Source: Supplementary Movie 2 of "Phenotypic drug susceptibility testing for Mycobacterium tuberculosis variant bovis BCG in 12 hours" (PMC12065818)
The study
The authors load mycobacteria into microchambers (50 × 60 × 1 µm) on a microfluidic chip, supply medium with or without an antibiotic, film them by time-lapse phase contrast (100X oil objective, 37 °C), and use a neural network (Omnipose, retrained on mycobacteria) to outline cells and measure total cell area per chamber. Narrow constrictions (down to 300 nm) at the end of each chamber hold cells in while medium flows through.

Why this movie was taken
It shows the segmentation at work on wild-type M. smegmatis NCTC 8159. Panels left to right: (a) phase contrast, reference without antibiotic; (b) phase contrast, rifampicin (RIF) 50 mg/L; a still network drawing; (c) and (d) segmented masks of (a) and (b). There is no fluorescent marker; mask colours are computer-assigned, apparently one per segmented object. The printed clock runs 00:00 to 04:00 (h:min). The standard protocol for this species is 1 h without drug, then 3 h with drug in the treated row, imaged every 2 min. No scale bar is visible.

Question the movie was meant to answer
How well do the masks follow the bacteria over time, and how does the area covered by cells change in each chamber?

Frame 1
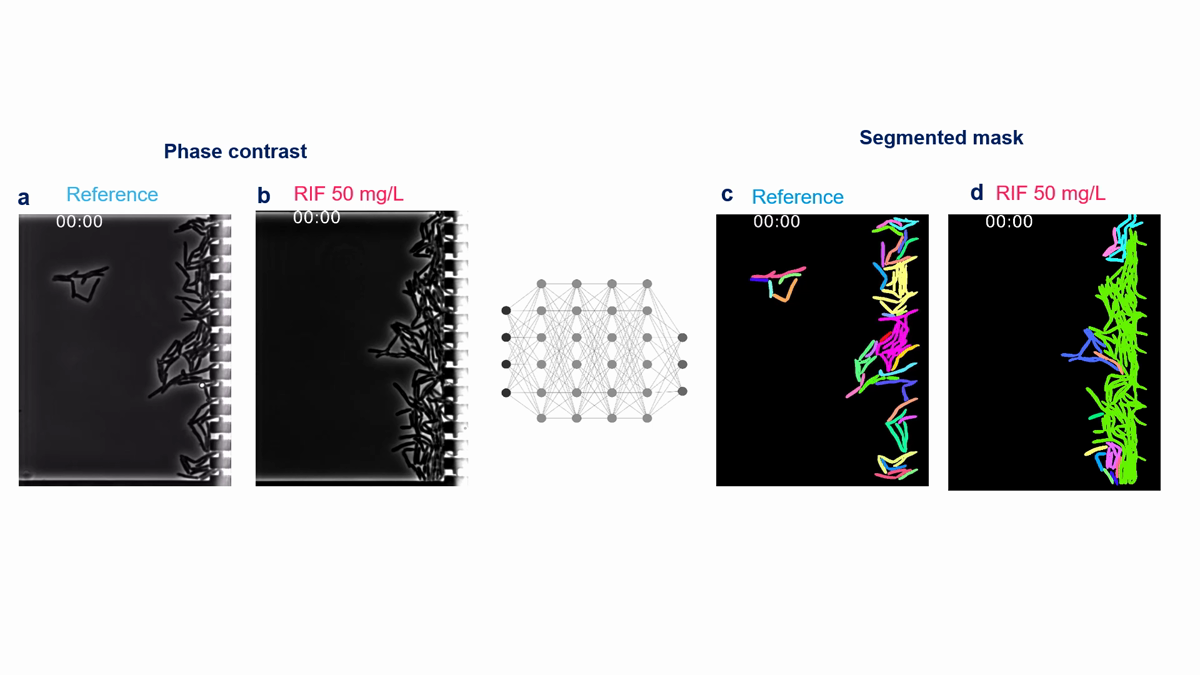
Rod-shaped *M. smegmatis* cells lie in a shallow layer against the constrictions that hold them while medium flows past, and they are at the start of the growth test. In both chambers most cells are banked along that edge, probably carried there by flow during loading. The reference also has a small group in open space, while the RIF cells start with about 1.4 times the covered area, so growth must be judged relative to each chamber's own start.

Mycobacteria are known to insert new wall near their poles, and daughters often snap into a V while still joined; the angled, touching rods here fit that habit, though loading could also arrange them so. Their waxy, mycolic-acid-rich envelope favours clumping.

Rifampicin binds the RNA polymerase β subunit and blocks early transcript extension, so growth should slow as RNA and then protein supply fails. *M. smegmatis* also carries Arr, which inactivates rifampicin, so the response need not be immediate. Under the standard protocol the treated cells would still be drug-free now.

The masks follow the banks of cells well, but many touching rods share one label, especially in the RIF chamber. Covered area is therefore a safer readout of biomass than object number.

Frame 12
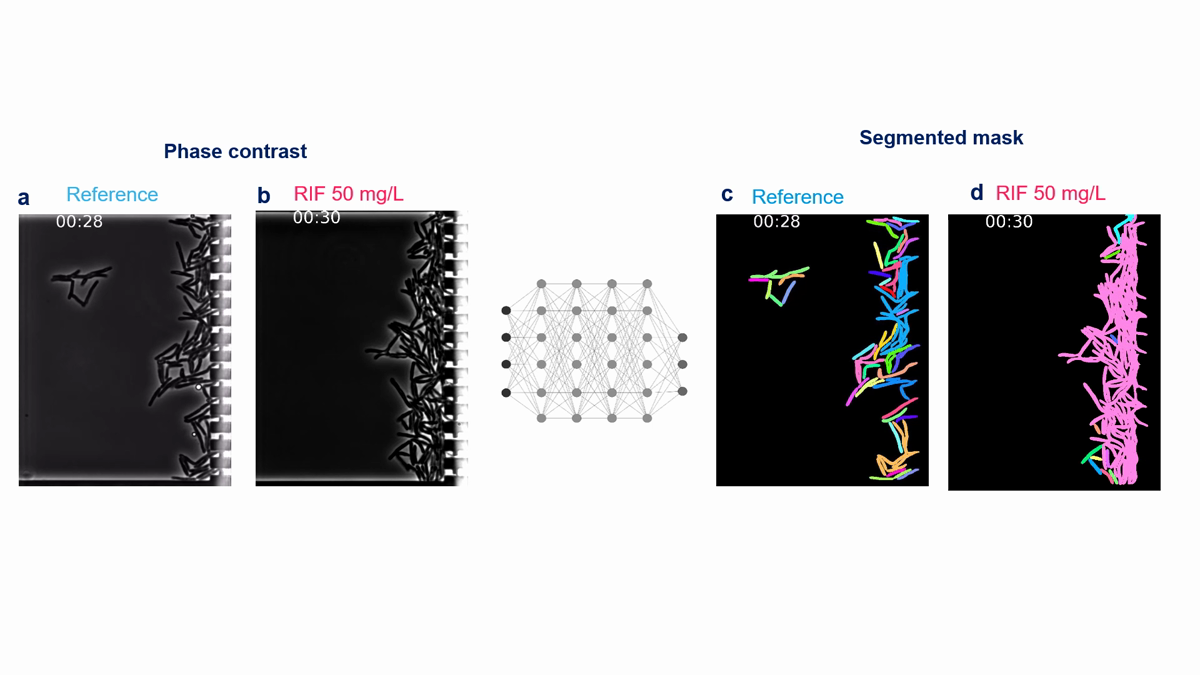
Cells in both chambers are elongating slowly, and their arrangement has hardly changed. Growth is clearest in the reference group in open space, where the rods reach slightly farther at their outer ends but stay joined at the same angles. In both banks the rods pack a little more tightly and a few tips extend farther into the chamber. *M. smegmatis* typically doubles in about three hours at 37 °C, so half an hour should add only roughly a tenth to cell area, which fits this small change.

The RIF chamber shows no sign of inhibition. If the standard protocol applies, its cells are still drug-free and this is their baseline growth.

The masks keep the outline of the banks, but labels merge and split between neighbouring time points, and most of the RIF bank now shares one label. These switches are not divisions or fusions. The open-space group also has more labels now, but without a visible septum or new V-snap I would not count divisions there.

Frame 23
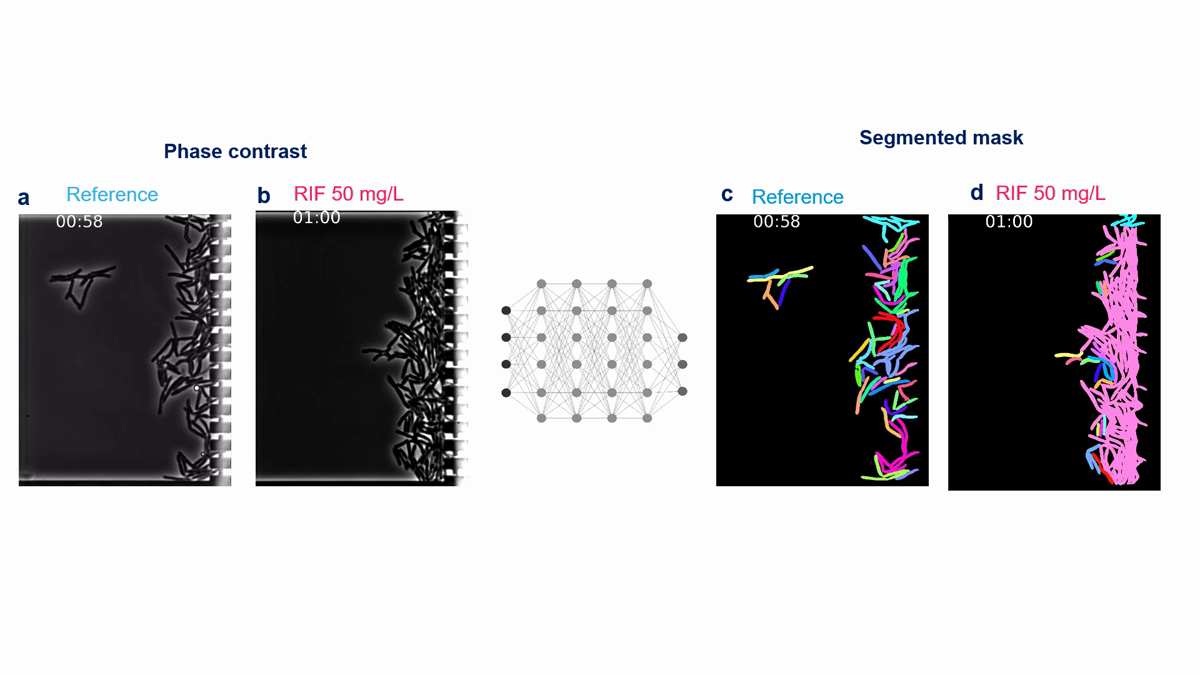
Cells in both chambers are still lengthening, and in the banks that growth now turns into pushing and turning. Covered area grows by about 10% in each chamber over this half hour, so the RIF cells keep pace with the reference. The open-space reference group shows the elongation most clearly: its outer tips reach slightly farther while its angles hold. In the reference bank, an outlying rod keeps nearly the same angle until 00:44, then swings closer to the bank by 00:48 and stays there. Such a quick turn among slowly growing cells could be a V-snap, in which daughters hinge as their shared outer wall breaks, or crowded neighbours slipping past each other; no septum is resolved to decide.

The RIF bank fills in and keeps its main shape. On the standard protocol, rifampicin would enter only about now, so this first hour is the baseline for judging later slowing.

Some outer RIF cells gain separate labels while most of the bank stays one object. Those labels flicker, whereas the mask outline follows the cells, including the turned rod.

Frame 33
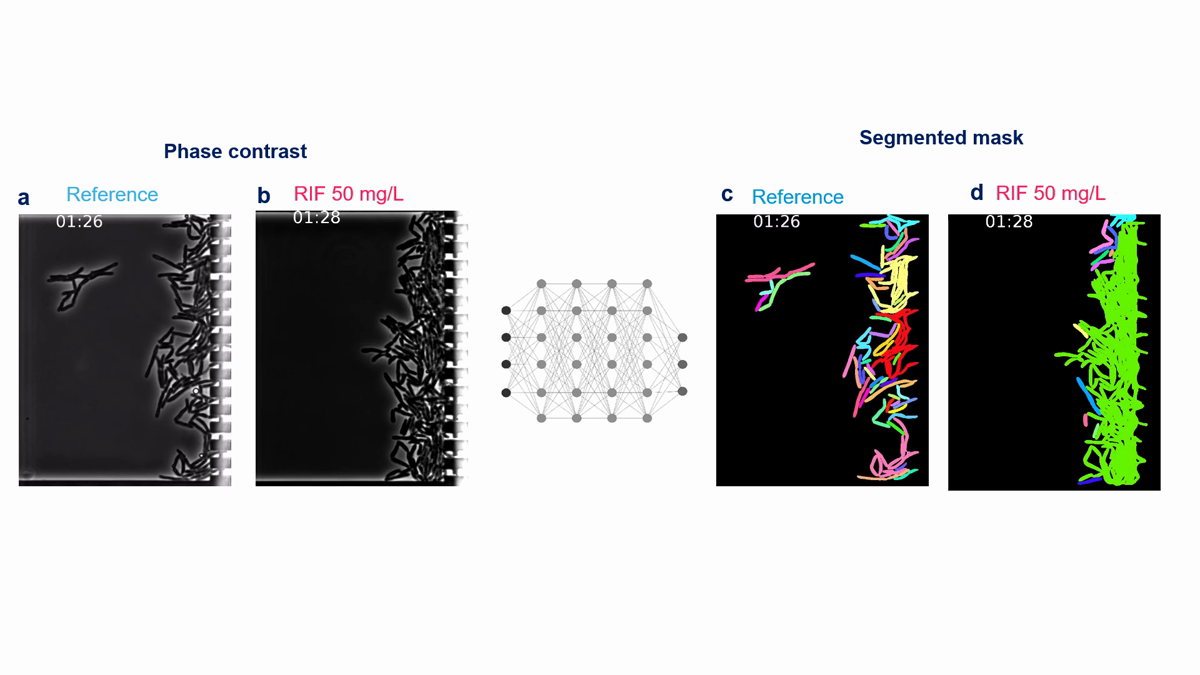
Cells in both chambers keep growing, and the RIF cells show no arrest: their covered area rises by about 15% over this half hour, at least matching the reference's 13%. The RIF bank thickens and its outer edge moves slightly into the chamber. Its cells also still hinge: the lowest edge rods swing toward the chamber's side wall between 01:00 and 01:06, and by 01:22 a bent, hook-like pair stands out nearby. By 01:28 a new tip juts out beside the protruding mid-bank rods, probably pushed or turned outward by growing neighbours.

On the standard protocol, the drug has been present for nearly half an hour. Transcription may already be falling, but existing ribosomes, proteins and wall enzymes could keep elongation going. Slow entry through the envelope and Arr could delay it further, so continued growth is not evidence of resistance.

In the reference open-space group, the lower rods turn between about 01:06 and 01:12, changing a simple V into a more sharply bent arrangement that then persists. The fast hinge after slow elongation suits a V-snap, though no septum is resolved.

The masks follow this bend and the advancing RIF edge. Tight packing, and possibly overlap in the 1 µm depth, could make RIF area understate added biomass.

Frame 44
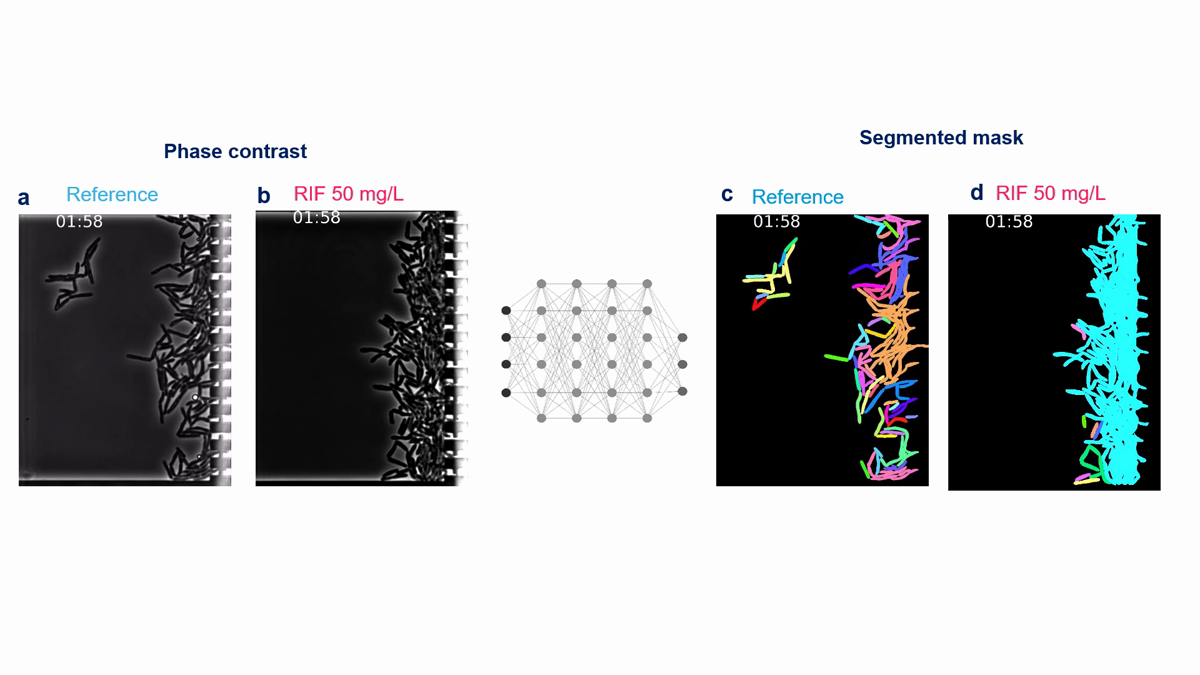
RIF cells now begin to lag, while reference cells are probably dividing as well as lengthening. Over this half hour covered area grows about 6% in the RIF chamber against 14% in the reference, the first clear difference. After nearly an hour of drug on the standard protocol, a falling RNA supply is the likely cause, though crowding could contribute.

On the outer edge of the reference bank, a long, nearly straight rod at 01:44 has become a sharp elbow by 01:48, one arm swung out into the chamber. The mask first gives the elbow one label, then separates the outer arm by 01:58. This is the best V-snap candidate so far: in *M. smegmatis*, mechanical rupture at the septum can separate daughters in about 10 milliseconds, leaving them hinged (PMC4999543).

The open-space group swings its upper rods upward by 01:30, partly back by 01:38, then more upright with new bends by 01:58. The return suggests flow or loose attachment moves it as well as division.

RIF cells keep their main fork but still move. A rod lying along the lower edge turns outward until it points straight into the chamber by 01:56, and rods at the upper end flip between 01:38 and 01:44. Slowed growth therefore has not yet stopped hinging or slippage. Nearly the whole bank shares one label, so only its outline is informative.

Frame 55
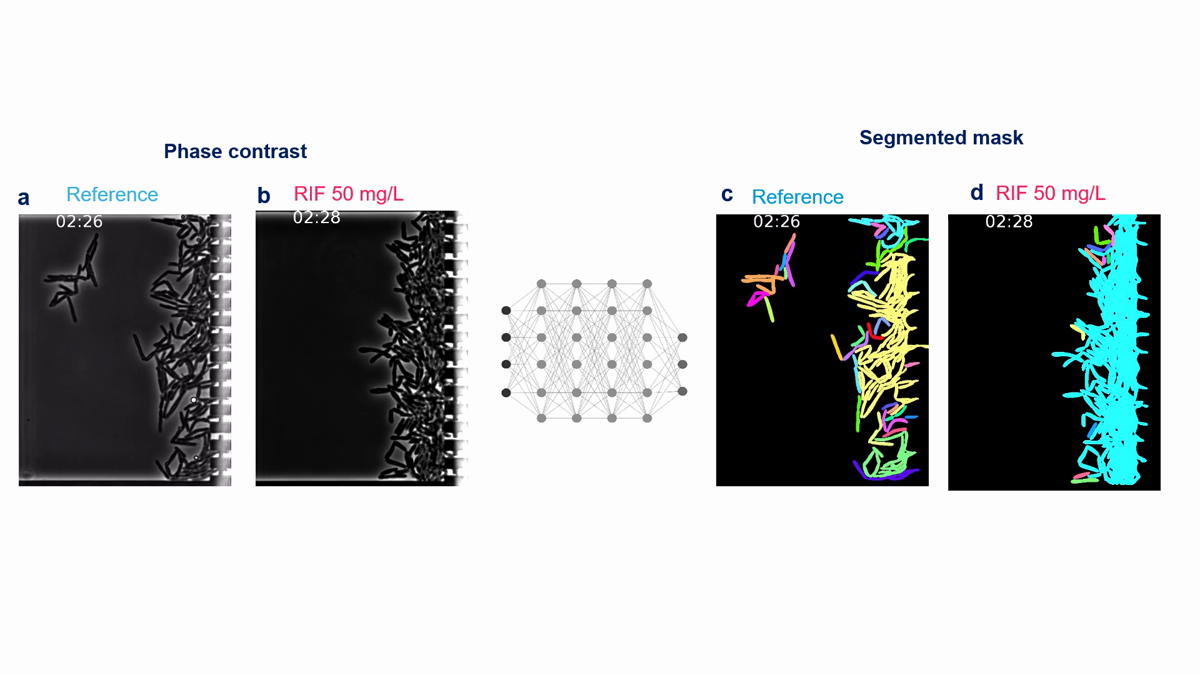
The two chambers are now diverging: reference cells keep growing, pushing and hinging outward, adding roughly 10% to their covered area, while RIF cells add only about 4% and the bank is nearly still. In the reference, the outer arm of the elbow swings steadily from pointing straight out at 01:58 to nearly upright by 02:26. That slow turn is unlike a snap, so growth of joined neighbours or flow is probably rotating an already hinged pair. Lower along the edge, rods reach farther beside the bank. In the open-space group, a lower rod that points straight toward the bank at 01:58 also turns progressively, with its largest step between 02:08 and 02:12, and points steeply away from the group by 02:26. One quick step within a continuing rotation suits a loose junction better than a single V-snap.

RIF cells keep the same protruding tips with little advance, although those tips have open space ahead. This weakens crowding as the sole explanation and fits falling RNA and protein supply after almost 1.5 h of drug on the standard protocol. No obvious lysis appears, so this looks like growth inhibition; killing cannot be judged.

The reference bank's centre now merges into one label too, as contacts increase, but its outline still follows the cells.

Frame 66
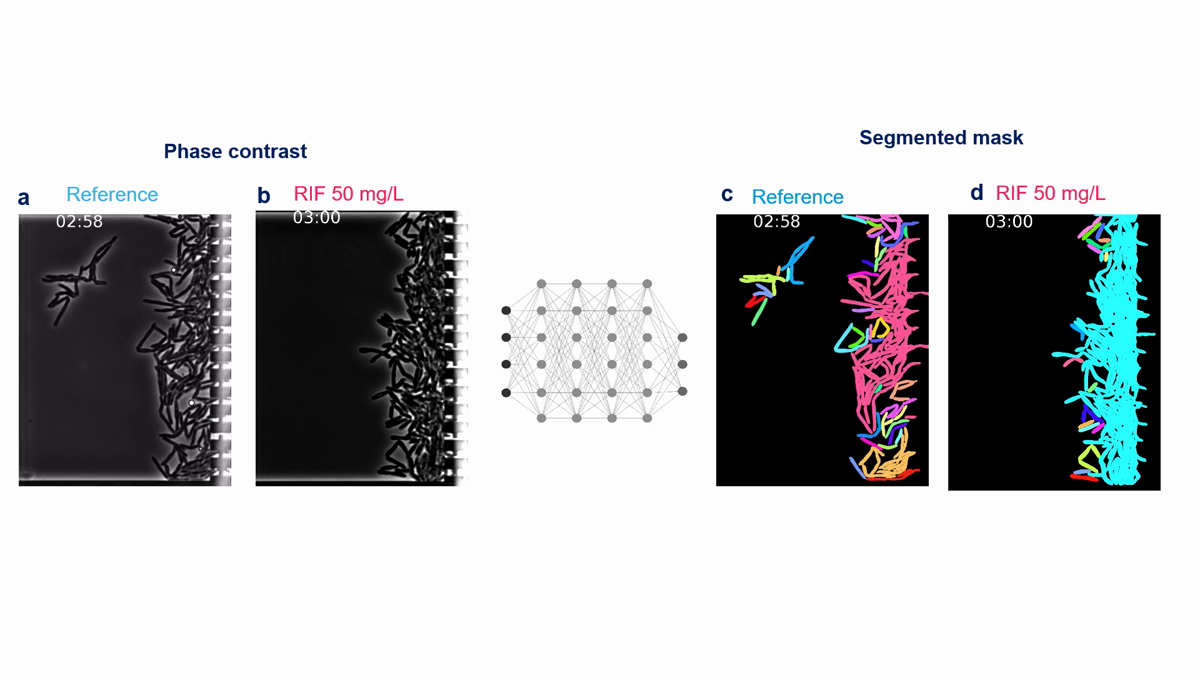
RIF cells have now stopped adding covered area, about 1.6 h after the drug would enter on the standard protocol, while reference cells keep growing. RIF area peaks near 02:38 at about 1.57 times its start and then slips slightly; the reference gains roughly another tenth and nears twice its start.

The elbow's outer arm passes upright by about 02:36 and then folds back over the next twenty minutes, until by 02:58 its tip lies against the bank. This weakens growth pushing it straight outward as the cause. More likely, joined cells turn about a flexible junction as they lengthen, with flow or envelope adhesion drawing the arm in. In the open-space group, the upper arm swings toward the bank by 02:34 and largely holds that direction, while the lower arm keeps turning the other way across the chamber. The middle arm keeps its direction, so these are hinge movements within the group rather than rotation of the whole.

The RIF mid-bank fork holds, but other RIF cells shift abruptly: several rods at the upper end fold toward the side wall between 02:48 and 02:50, opening a gap, and parallel rods below the hook turn outward between 02:54 and 03:00. With area flat, slippage, flow or late separation of joined cells explains these moves better than growth. Edge cells still look dense in phase contrast, which says little about viability.

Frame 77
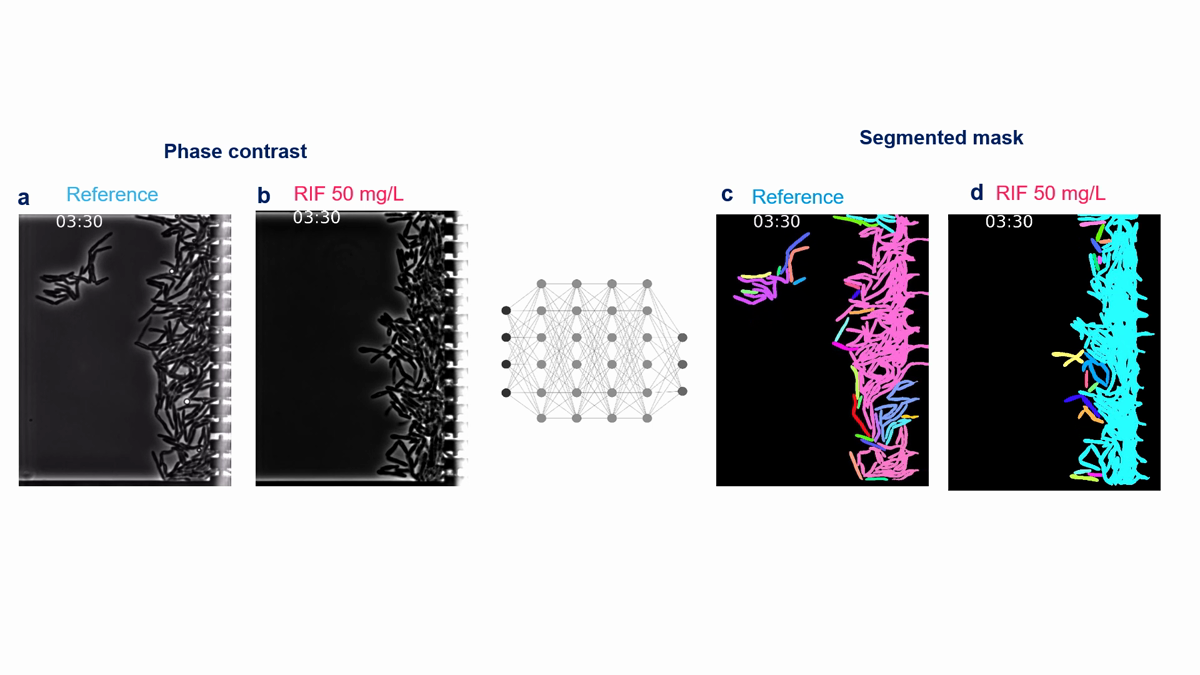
Some RIF cells now appear to lose their contents, about 2.4 h into drug on the standard protocol, while reference cells keep adding biomass. Along the lower part of the RIF bank, a rod beside the open loop turns from dense to pale between 03:18 and 03:22, a second follows across the loop by 03:24, and one of the hook's rods by 03:26. By 03:30 the block of parallel rods below the hook is gone, leaving a pale remnant. These cells fade within one time step while neighbours stay dense, so leakage or lysis is likelier than a focus change; slippage out of the layer remains possible, and the missing rods may simply have been carried away. Covered area falls about 3%, although the masks still outline the pale rods and so count cells that may be dead. The mid-bank fork persists.

Reference area grows about 14%. One reference cell also fades: the folded elbow's outer arm becomes thin and pale between 03:12 and 03:16, so occasional loss is not unique to drug.

In the open-space group, the lower arm still points away at 03:08 but has folded up beside the middle arm by 03:12 and stays there. The paired rods of the upper arm both bend by 03:26. Both are V-snap candidates, though existing flexible junctions could also fold. Continued attachment probably reflects incomplete daughter separation and a sticky, lipid-rich envelope.

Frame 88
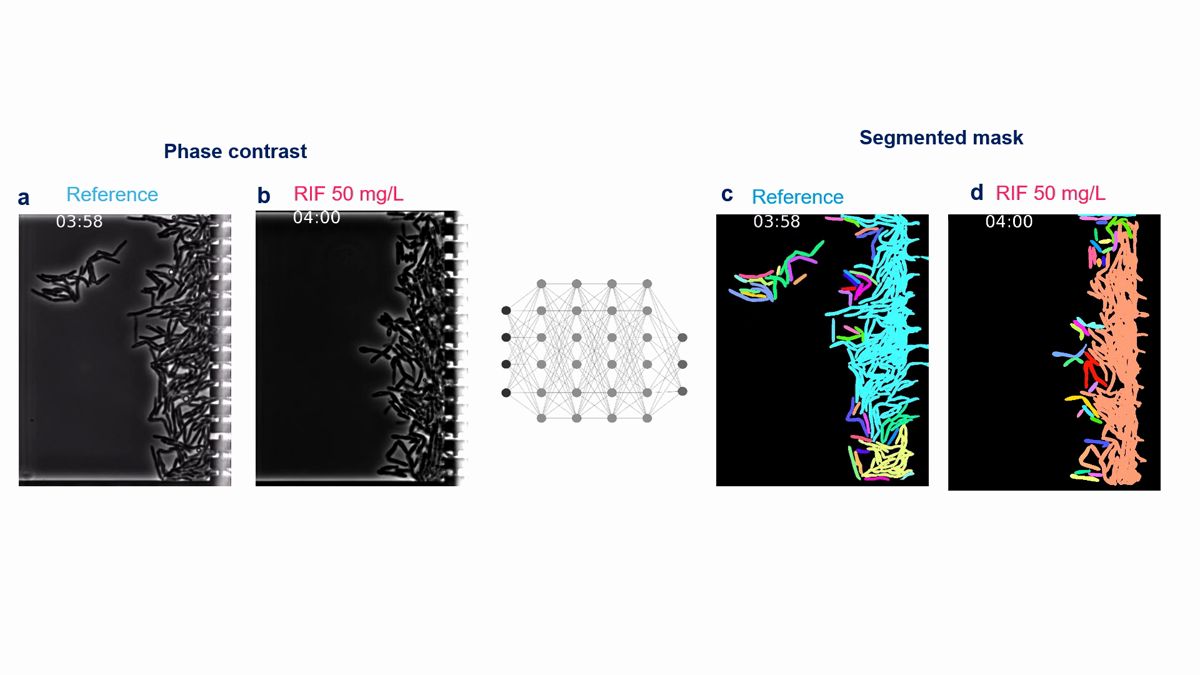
RIF cells lose covered area while reference cells continue to grow at the end of the test. Over this half hour RIF area falls about 8%, to about 1.4 times its start, and the reference rises about 7%, to 2.4 times. More RIF edge cells fade abruptly: one beside the upper wall by 03:36 and one next to the fork between 03:46 and 03:50, while the fork and the lowest loop stay dense and still. After about 3 h of drug on the standard protocol, this fits growth arrest followed by leakage or lysis of some cells. In other *M. smegmatis* work, most cells under 20 mg/L rifampicin stopped growing and only 2 of 150 lysed within 6 h (PMC6181997), so slippage out of the layer, closer packing and missed outlines may also lower the area. Only regrowth after washout would show which dense cells survive.

In the open-space group, the bent upper arm folds almost flat toward the bank by 03:36 and holds until 03:46. By 03:50 the outer half of its longer rod has hinged upward at a new point, while its shorter neighbour stays put. A sharp, lasting bend partway along a previously straight rod is a V-snap candidate, not a reopening of the earlier fold. Mid-bank, the pale former elbow arm swings upright between 03:46 and 03:54, probably moved passively by its dense, growing neighbours.

The masks follow these folds, including pale cells, so they measure outlined area rather than living cells.

